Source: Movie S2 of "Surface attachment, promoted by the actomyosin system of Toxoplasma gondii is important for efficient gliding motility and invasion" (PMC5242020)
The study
The authors compare Toxoplasma tachyzoites lacking actin (act1), myosin light chain 1 (mlc1) or myosin A (myoA) with control parasites, to work out what the parasite's actomyosin system does during movement on surfaces and entry into host cells.

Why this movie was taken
It is a control example for the 2D motility assay, in which individual parasites are tracked and their type of movement, path length and speed are measured. It shows an RH KillerRed parasite, with no gene knockout named, on a glass-bottom dish coated with foetal bovine serum. The single panel is greyscale fluorescence from the A594 (red) channel; the bright signal is presumably the red fluorescent protein KillerRed, marking the parasite. The methods give a 20× objective for this assay. Images were taken at one frame per second, 91 frames, with a printed clock running from 00:00 to 01:30 (minutes:seconds). A scale bar is drawn at top left; its length is not stated for the movie (10 µm in the related figure).

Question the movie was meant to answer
Does a control parasite move over the coated surface, and if so, along what kind of path, how far and how steadily?

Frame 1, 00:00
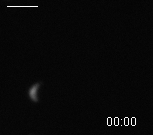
The system is a single Toxoplasma tachyzoite, a crescent-shaped cell that travels without cilia, flagella or crawling protrusions. In the prevailing model from other work, adhesins secreted from micronemes at the apical end grip the substrate and are coupled to short actin filaments beneath the plasma membrane. Myosin A, with its light chain MLC1, is anchored in the inner membrane complex and drives that actin rearward, so the cell slides forward. Spiral microtubules beneath the pellicle give the body its curved, chiral form, which is thought to bias gliding into circles or helices, while upright cells may twirl on the posterior end. This parasite has no named knockout, so its path provides the reference for judging what loss of actin, MLC1 or MyoA costs.

At the start, the tachyzoite lies on its side on the serum coating, its KillerRed signal tracing an intact, bent body about 7 µm long if the bar is 10 µm. One end narrows and dims, so it may be the apical tip or may be lifted out of focus; polarity is not yet certain. No host cell is visible, and one frame cannot show whether the parasite is gliding or firmly attached; its displacement will tell.

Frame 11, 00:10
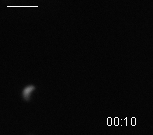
The tachyzoite is reorienting, not yet gliding productively. In the first five seconds its blunt end swings outward by about 2–3 µm while its tapered end stays close to where it was, so the body pivots through roughly 20–30°. The tapered end then draws back, and by 00:10 the cell looks shorter and blunter there, with the opposite end dimmer, as if the body has rolled or tipped relative to the focal plane.

The body's net shift is only about 2 µm (if the bar is 10 µm), mostly toward its convex side, whereas a glider would follow its long axis. Circular gliding in other work typically runs at 1 µm/s or faster. One end was probably tethered more firmly than the other, leaving the free end to swing. Motor force pulling on patchy adhesions could do this, but so could fluid drift of a loosely held cell. The change in the tapered end favours tilt as part of its earlier appearance, so polarity remains open.

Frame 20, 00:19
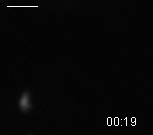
The tachyzoite changes posture after a near-pause, then makes its first quick move roughly along its own long axis. Until about 00:14 it holds its place. By 00:16 its outline has shortened to a compact, brighter oval, as expected if the curved body tips or rolls so that it is seen more end-on. By 00:18 it lies as a crescent again, its axis turned by some tens of degrees and its formerly dim end now extended and tapered. The body centre moves more than 1 µm in the second to 00:18 and about 1.7 µm in the next (assuming a 10 µm bar), both toward that end, so nearly all of the interval's 3.5 µm net shift comes in these two seconds.

This stop-then-surge pattern fits motor force building against adhesions until some release, perhaps starting a helical glide, in which a tachyzoite rolls as it advances. The tapered leading end is therefore probably apical. However, the cell blurs and dims as it moves, so it may be lifting from the surface, and detachment with passive drift remains possible. Continued travel along the axis would favour gliding.

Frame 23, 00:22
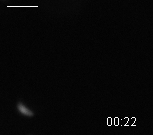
The tachyzoite is turning as it advances, in what may be the first arc of a circular glide or one swing of a helical one. Its rear end comes to rest roughly beside where its midbody lay at 00:19, while the front end bends toward the cell's concave side, rotating the axis by about 55°. The body centre moves about 2.5 µm (if the bar is 10 µm), fastest in the first second at about 1.7 µm/s. It then slows to about 0.6 µm/s as turning dominates, with the rear swinging outward more than the front advances.

The KillerRed outline also sharpens and brightens into a fuller crescent, so the cell has probably settled flatter on the serum coating, which weakens the detachment-and-drift reading. Rearward motor force along a curved body lying on its side could steer it this way, and the leading end is probably apical. Three seconds cannot separate the two kinds of gliding, nor exclude a pivot around a tethered front. Continued travel round the same arc would favour circular gliding; a roll that reverses the body's curve would favour helical.

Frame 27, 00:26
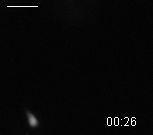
The tachyzoite now rolls about its long axis and then slides forward, the signature of helical rather than circular gliding. At 00:23 the curved body looks nearly straight, and by 00:24 it is a crescent again but bowed to the opposite side, as expected after roughly a half-turn. In other work, helical gliders rotate by about 180° around the curved long axis in each cycle [PMC3906025]. Active bending could also reverse the curve, though roll fits the cell's fairly stiff, chiral pellicle better.

The body centre moves about 0.7–0.8 µm/s during the roll, then advances about 2.2 µm from 00:24 to 00:25 and 1.5 µm in the next second (if the bar is 10 µm). The rear follows the front, which argues against a tethered front and makes the leading end probably apical. By 00:26 the front is compact and bright while the rear trails thin and dim, so the body has probably begun tilting or rolling again. Uneven speed suggests adhesions engage and release as different faces of the body meet the serum, with actomyosin presumably driving the slide.

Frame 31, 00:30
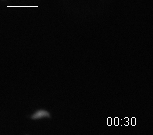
The tachyzoite first swings into a new heading, then rolls again almost in place. By 00:27 it is a compact oval with a faint extension on the leading side, probably because its front has lifted out of focus. At 00:28 it lies as a full crescent with its axis turned by about 65°, away from the side it had curved toward in the last slide, its centre having moved about 1 µm each second (if the bar is 10 µm).

Forward progress then nearly stops: the body looks straighter at 00:29, and by 00:30 the crescent bows the opposite way. Both ends stay within about 0.5 µm of their places while the midbody crosses between them, so the final second's 1 µm shift is mostly rolling, not gliding. This second curvature reversal, about six seconds after the first, strengthens the helical reading, with roll still more likely than bending. Adhesions probably hold near the ends while motor force twists the cell onto its other side; a forward slide next would support that cycle.

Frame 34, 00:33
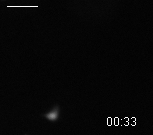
The tachyzoite completes the forward slide expected after its last roll, then starts another lift-and-turn. At 00:31 the front slides ahead by about 2.4 µm toward the concave side and the rear follows, so adhesions now let the body slide rather than holding it. The centre moves about 1.3 µm in that second, 1.8 µm in the next and 1.2 µm in the last, nearly 4 µm in all (if the bar is 10 µm), close to typical gliding speed.

By 00:32 the front is broader and brighter while the rear thins and dims. A second later the body is compact, with a faint extension pointing away to the other side of its former heading. The front has probably lifted and swung over while the midbody stays near the serum. This posture resembles that at 00:27, about six seconds earlier, so roll, slide and lift look like a repeating helical cycle. Repetition with net advance favours motor-driven gliding over drift, although this control alone cannot identify the motor.

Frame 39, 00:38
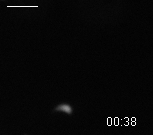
The tachyzoite completes another roll-and-slide, now for the third time, so helical gliding looks sustained. By 00:34 its compact body has opened into a nearly straight rod, with the faint extension now in focus as the front, supporting the earlier reading that the front had lifted and swung over. Its centre then moves only about 0.5 µm per second as the curve reappears by 00:36, probably as the chiral body rolls a partial turn and settles on its side.

Sliding resumes at about 1.5–1.8 µm/s (if the bar is 10 µm), for a net shift near 4.5 µm. The front advances and bends toward the concave side, and the rear then catches up by over 2 µm, as if rear adhesions release late. By 00:38 the front is bright and the rear thin, the posture seen at 00:26 and 00:32. This roughly six-second rhythm probably reflects body geometry setting which faces can grip, with motor force presumably driving both roll and slide. Another front lift should follow.

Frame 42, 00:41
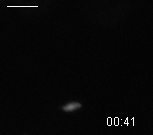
The tachyzoite makes the front lift predicted at 00:38, then lays its front down on a new heading, so the helical cycle continues. By 00:39 the body is compact and bright, with a faint, out-of-focus extension pointing to the opposite side of its path from where the front had curved. Over the next two seconds this extension sweeps back toward the direction of travel and sharpens into the front of a nearly straight rod, the posture seen at 00:34. Lifts at 00:27, 00:33 and 00:39 keep the roughly six-second rhythm, which a passive body would hardly keep. Even so, a large blurred body, probably a cell in suspension, drifts overhead in roughly the same direction at about 0.5 µm/s, so fluid flow could add to the travel.

The centre moves about 0.7–0.9 µm/s, a net shift near 2.1 µm (if the bar is 10 µm). The rear advances about 1.6 µm by 00:39, then almost holds while the front swings 2 µm and then 1.5 µm. Adhesions under the rear half probably anchor the cell while motor-driven rolling carries its curved, unattached front through an arc, letting it regain contact ahead. A partial roll and slide should follow.

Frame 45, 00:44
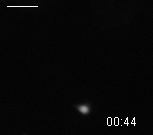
The tachyzoite completes the partial roll and slide expected after its last front lift, then begins lifting again, so helical gliding persists into a fourth cycle. At 00:42 the straight rod becomes a crescent while its centre moves only about 0.6 µm, mostly a roll onto its side. It then slides about 2.7 µm by 00:43 (if the bar is 10 µm): the front advances along the concave side and the rear follows by about 2.4 µm, so adhesions along the body must let it slip through rather than pinning one end.

By 00:44 the centre has advanced another 0.9 µm or so and the body has contracted in outline to a compact, bright oval, with a thin rear tail and a faint haze on the convex side of the front. The front has probably lifted while the rear catches up. This comes about five seconds after the last lift, close to the earlier six, consistent with body geometry pacing motor-driven rolling. The front should next swing down ahead.

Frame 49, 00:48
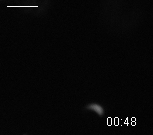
The tachyzoite completes the front swing expected after its 00:44 lift, rolls onto its side and slides again, so helical gliding continues. At 00:45 the faint, lifted front reappears on the far side of the path from its previous bend, the body bowed slightly the other way. By 00:46 the front is sharper and the bow is reversing, and at 00:47 the cell lies as a full crescent. The centre moves about 1 µm/s during the swing, slows to roughly 0.5 µm/s as the roll finishes, then advances about 2 µm in the last second (if the bar is 10 µm).

In that last second the rear moves forward about as far as the front, so this is sliding rather than pivoting. Motor force probably yields mostly rotation while only part of the chiral body grips, and forward travel once its side contacts the serum. The repeated order of swing, roll and slide supports this, although adhesions are not visible. The brighter front and thinning rear match the posture before earlier lifts, so another is likely soon.

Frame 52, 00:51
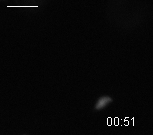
The tachyzoite makes the lift expected after its last slide, swings its front to a new heading and rolls onto its other side, starting a fifth cycle of helical gliding. At 00:49 the body is compact and bright, with a short rear tail and a faint haze where the front has risen on the former convex side. By 00:50 the front is down ahead, the axis turned by roughly 50°, and the body bows the opposite way.

The bow then reverses by 00:51 while both ends stay nearly in place, so the last 0.8 µm or so is mostly roll. The centre had moved about 1.4 and 1.2 µm in the two preceding seconds (if the bar is 10 µm). The curve now has the same handedness relative to heading as at 00:48, as expected if a fairly stiff, chiral body has completed about one rotation. In-plane bending explains the intervening lift poorly. Actomyosin force on adhesions probably drives the turn, and a slide should follow.

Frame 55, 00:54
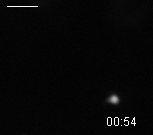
The tachyzoite makes the slide expected after its last roll and then tips upward again, so helical gliding continues at a rhythm of about five seconds. From 00:51 to 00:52 it finishes settling on its side: the curve deepens into a full crescent while the centre moves only about 0.5 µm (if the bar is 10 µm). It then slides about 1.9 µm by 00:53, front and rear advancing by similar amounts as the axis turns toward the concave side, so the cell is following its own curvature rather than pivoting on one end.

By 00:54 the centre has moved about another 1.4 µm and the body is compact and much brighter, as expected when its length is stacked along the viewing axis. A short rear tail and faint haze on the convex side suggest the rear has caught up while the front lifts. Rear adhesions probably release as the chiral body rolls. Upright twirling could begin from this posture, but a forward front swing would favour another helical cycle.

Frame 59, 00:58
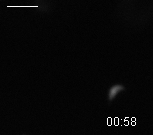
The tachyzoite swings its lifted front forward and rolls onto its other side, so it begins another helical cycle rather than the upright twirling considered at 00:54. By 00:55 the front extends ahead on the former convex side, its length again spread along the surface, and the body centre has moved about 1 µm (if the bar is 10 µm).

The cell then slows to roughly 0.5–0.7 µm/s, with its rear almost stationary, as the bowed body appears straight at 00:56–00:57. By 00:58 it is a crescent bowed the opposite way. This restores the curvature seen before the lift, as expected from roll of a stiff, chiral pellicle. In that last second the front sweeps about 1.4 µm toward the concave side, while the rear creeps forward by less than 1 µm.

Rear adhesions probably anchor the body while motor force turns it. The roll takes about a second longer than in the last cycle, perhaps because fewer adhesions engage. A slide should follow if the front now grips.

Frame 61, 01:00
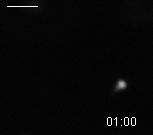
The tachyzoite makes the slide expected after its slow roll and then tips up steeply, closing another helical cycle. From 00:58 to 00:59 its centre advances about 1.5 µm (if the bar is 10 µm), with front and rear moving by similar amounts and the crescent turning toward its concave side. The front therefore probably gripped, and the whole body slid along its own curve rather than pivoting.

By 01:00 the cell has become a compact, much brighter spot with a short, dim rear tail, as expected when most of its length stands along the viewing axis. The centre has moved about another 1.4 µm, now toward the former convex side, so motor-driven roll is probably lifting the front out of the curve. No separate faint front is visible, so it may lie almost directly above the body.

This lift comes about six seconds after the last, suggesting that the longer roll delayed the cycle without breaking its order. Upright twirling remains possible; a forward front swing would again favour helical gliding.

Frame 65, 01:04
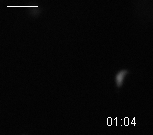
The tachyzoite swings its front down ahead and rolls onto its other side, so it starts another helical cycle rather than upright twirling. By 01:01 a faint tapered front appears on the former convex side, and the bright upright spot has spread into a curved body. A second later it looks nearly straight, its centre having moved about 0.8 and then 0.9 µm (if the bar is 10 µm).

Progress then falls to about 0.4–0.6 µm/s while the bow reverses, slight at 01:03 and a full crescent by 01:04. The front has swept over 3 µm across the path since 01:01, whereas the rear creeps forward by less than 1 µm after 01:02. Motor force is probably turning the chiral body about a rear anchor, with little of the front yet gripping.

This roll is about as slow as the previous one, so the cycle is perhaps lengthening through weaker or fewer adhesions, though its order holds. A slide should come next.

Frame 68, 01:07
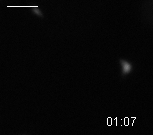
The tachyzoite makes the slide expected after its last roll, tips up, and begins throwing its front over to the other side, so another helical cycle closes. At 01:05 the crescent advances about 1 µm along its curve (if the bar is 10 µm), the front by nearly twice as much as the rear. The centre then jumps over 2 µm in one second as the rear catches up by over 2 µm, leaving a bright, compact body with a thin tail. Rear adhesions probably release as the front rises. By 01:07 a faint extension, probably the lifted front, points to the former convex side, and the centre's advance has slowed to about 1 µm/s.

This lift again follows the last by six seconds, within the earlier five-to-six-second range, so a lengthening cycle is not supported: the slow roll was offset by a fast slide.

At the field's edge, a second body tightens from a round, blurred disc into a sharp, elongated cell by 01:07. It is probably another tachyzoite sinking out of suspension onto the dish; whether it will glide is not yet clear.

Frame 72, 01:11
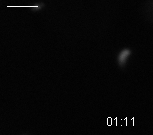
The tachyzoite completes the front swing begun at 01:07, rolls onto its other side and slides, carrying helical gliding into another cycle. By 01:08 the extension has sharpened into a front on the former convex side, confirming that it had lifted over. The body looks nearly straight at 01:09 and forms a crescent bowed the opposite way by 01:10. Meanwhile the centre moves about 0.5–1 µm/s (if the bar is 10 µm), and the front sweeps about 1.7 µm in the last second of the roll.

It then advances about 2 µm by 01:11, front and rear together, so adhesions again permit sliding rather than pivoting. This roll takes about as long as the last two, yet a full slide still follows, so slow rolling alone does not show failing adhesion. The bright front and thin rear suggest another lift is near.

The second parasite turns and dims at the field edge, perhaps tilting after it touched down, and hardly shifts while the first slides fastest. This argues against shared drift.

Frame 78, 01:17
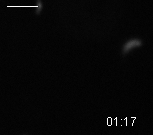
The tachyzoite makes the lift expected after its 01:11 slide, throws its front across the path and rolls back onto its side, completing another turn of its helical glide. At 01:12 it is a compact, bright spot with a short rear tail. By 01:13 the front reappears on the former convex side, then sweeps roughly 5 µm across the path by 01:15 (if the bar is 10 µm). The rear barely moves from 01:14 to 01:16, so rear adhesions probably anchor this swing while the centre shifts only 0.6–0.9 µm/s.

Between 01:16 and 01:17 the nearly straight body becomes a full crescent, bowed as at 01:11, and its centre jumps about 2.4 µm. The front advances about 3 µm and the rear about 2 µm, so most of the jump is a true slide, with settling of the front adding to it. The lift again comes six seconds after the last.

The second parasite turns by about 60° at the field edge with little visible displacement, so it is reorienting, but gliding is unproven.

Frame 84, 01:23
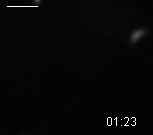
The tachyzoite makes the lift expected after its 01:17 slide, but then lingers in its roll and has not yet resumed sliding. By 01:18 it is a compact, bright spot with a faint front on the former convex side, its centre having moved nearly 2 µm (if the bar is 10 µm). The lift again follows the last by six seconds. The front is down ahead by 01:19.

For the next three seconds the nearly straight body creeps, at less than 0.5 µm/s on average. The curve returns gradually, slight at 01:21 and plain by 01:23, when it again bows as at 01:17 and the front sweeps about 1.5 µm while the rear hardly moves. The roll itself therefore comes at about its usual time; what is late is the slide. Rear adhesions probably hold the cell while it turns. The crescent is short and blurred, so it may be partly tilted, with too little of its side gripping to convert motor force into sliding. A lift after 01:24 would break the rhythm.

The second parasite shrinks to a bright, compact spot cut by the field edge during this near-stall, so it is probably tipping upright or backing out of view; gliding is unproven.

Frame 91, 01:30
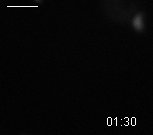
The tachyzoite resumes sliding after its near-stall, then lifts, swings its front over and rolls again, so helical gliding survives to the end of the movie. The crescent slides about 2 µm by 01:24 (if the bar is 10 µm), its rear thinning as the front turns toward the concave side. At 01:25 it is a bright, compact, upright spot, seven seconds after the last lift. That breaks the six-second rhythm but not the order, so the cycle probably waits on when enough of the body grips and slides, not on a fixed clock.

By 01:26 the front points to the former convex side. The bow has reversed by 01:28, and progress falls from about 1.4 to 0.3 µm/s by 01:30. The cell ends bowed but not yet sliding, dimmer and blurred, perhaps partly off the surface. A large blurred body, probably a cell in suspension, drifts up beside it; whether the two touch cannot be seen.

This control therefore travels persistently but unevenly, with eleven lifts from 00:27. Comparison with the mutants must show which motor parts sustain that cycle. The second parasite fades at the edge, its gliding unproven.

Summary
The tachyzoite moves by turning motor force on surface adhesions into sliding and rolling of a stiff, chiral body. In the prevailing model from other work, myosin A pulls adhesin-linked actin rearward; this movie shows the movement, not the molecules. Distances assume a 10 µm bar.

Until about 00:15 the cell mostly pivots and shifts little. It tips up at 00:16–00:17, surges along its axis and turns. Curvature reversals at 00:22–00:24 and 00:28–00:30 then mark helical gliding.

From 00:27 the cell repeats one order: front lift, swing to a new heading, roll onto its side, forward slide. Eleven lifts run from 00:27 to 01:25, five to seven seconds apart; the tip-up at 00:16 probably began a first, slower cycle. The body moves at about 0.2–1.2 µm/s during most swings and rolls, with the rear probably anchored, then slides at 1.5–2.7 µm/s. Each slide curves clockwise as displayed and each lift throws the front back the other way. This matches published helical gliding: a clockwise arc with a half-turn, then an apical lift and flip [PMC3906025]. Interference imaging in other work saw contact shrink to a posterior spot as the apical end lifts [PMC9839348], which supports the rear anchor. A near-stall at 01:19–01:23 delays one slide without changing the order. The parasite ends rolled but not yet sliding at 01:30, blurred and perhaps partly raised.

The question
Yes, this control parasite moves persistently after a hesitant start. From 00:30 to 01:30 it advances roughly 50 µm along a smoothed path, about 0.85 µm/s on average. Whole-movie net displacement is near 40 µm, against a smoothed path of roughly 65 µm. The movement is helical, not circular or twirling, and unsteady within each cycle. The frames at 00:00, 00:30, 00:48, 01:04 and 01:30 show the travel; 00:28–00:33 and 01:05–01:11 show the cycle best.

Fluid drift is not the main cause. Blurred bodies, probably suspended cells, do drift overhead at about 0.5–1 µm/s in roughly the parasite's early direction. But the parasite outpaces the first of them, turns nearly across that direction after 00:54, and keeps its ordered cycle.

The movie answers clearly for this cell, but only partly for controls generally. It shows one tracked parasite, assumes the bar length, and cannot identify the motor without the mutants.

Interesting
First, the cell advances about 5 µm per lift cycle (4.5–5.8 µm), less than its body length of about 7 µm. Body shape may set the pitch while grip sets the timing, as the seven-second delay suggests. I am moderately sure of the regularity, much less of the cause. Vary the serum coating and compare pitch with period, using three-dimensional imaging to confirm roll.

Second, the clockwise slides and opposite lifts nearly cancel, and the overall path follows from their small imbalance. It bends slightly clockwise until about 00:44, sweeps roughly 80–90° the other way by 01:12, then turns back by over 30° in the next cycle. Each step is stereotyped, but the long-range course is not a steady arc, so grip or chance may set it more than chirality does. Track many cells, measuring the two turns separately.

Third, mean advance falls slightly, from about 1 µm/s (00:30–00:48) to about 0.8 µm/s (01:04–01:30), with the near-stall late. Advance per cycle stays at 5 µm or more until the last full cycle (4.5 µm), so much of the fall is slower timing. KillerRed makes reactive oxygen when illuminated, so photodamage is possible, as are weaker adhesion or chance. My confidence is low. Compare light doses and a non-phototoxic label.

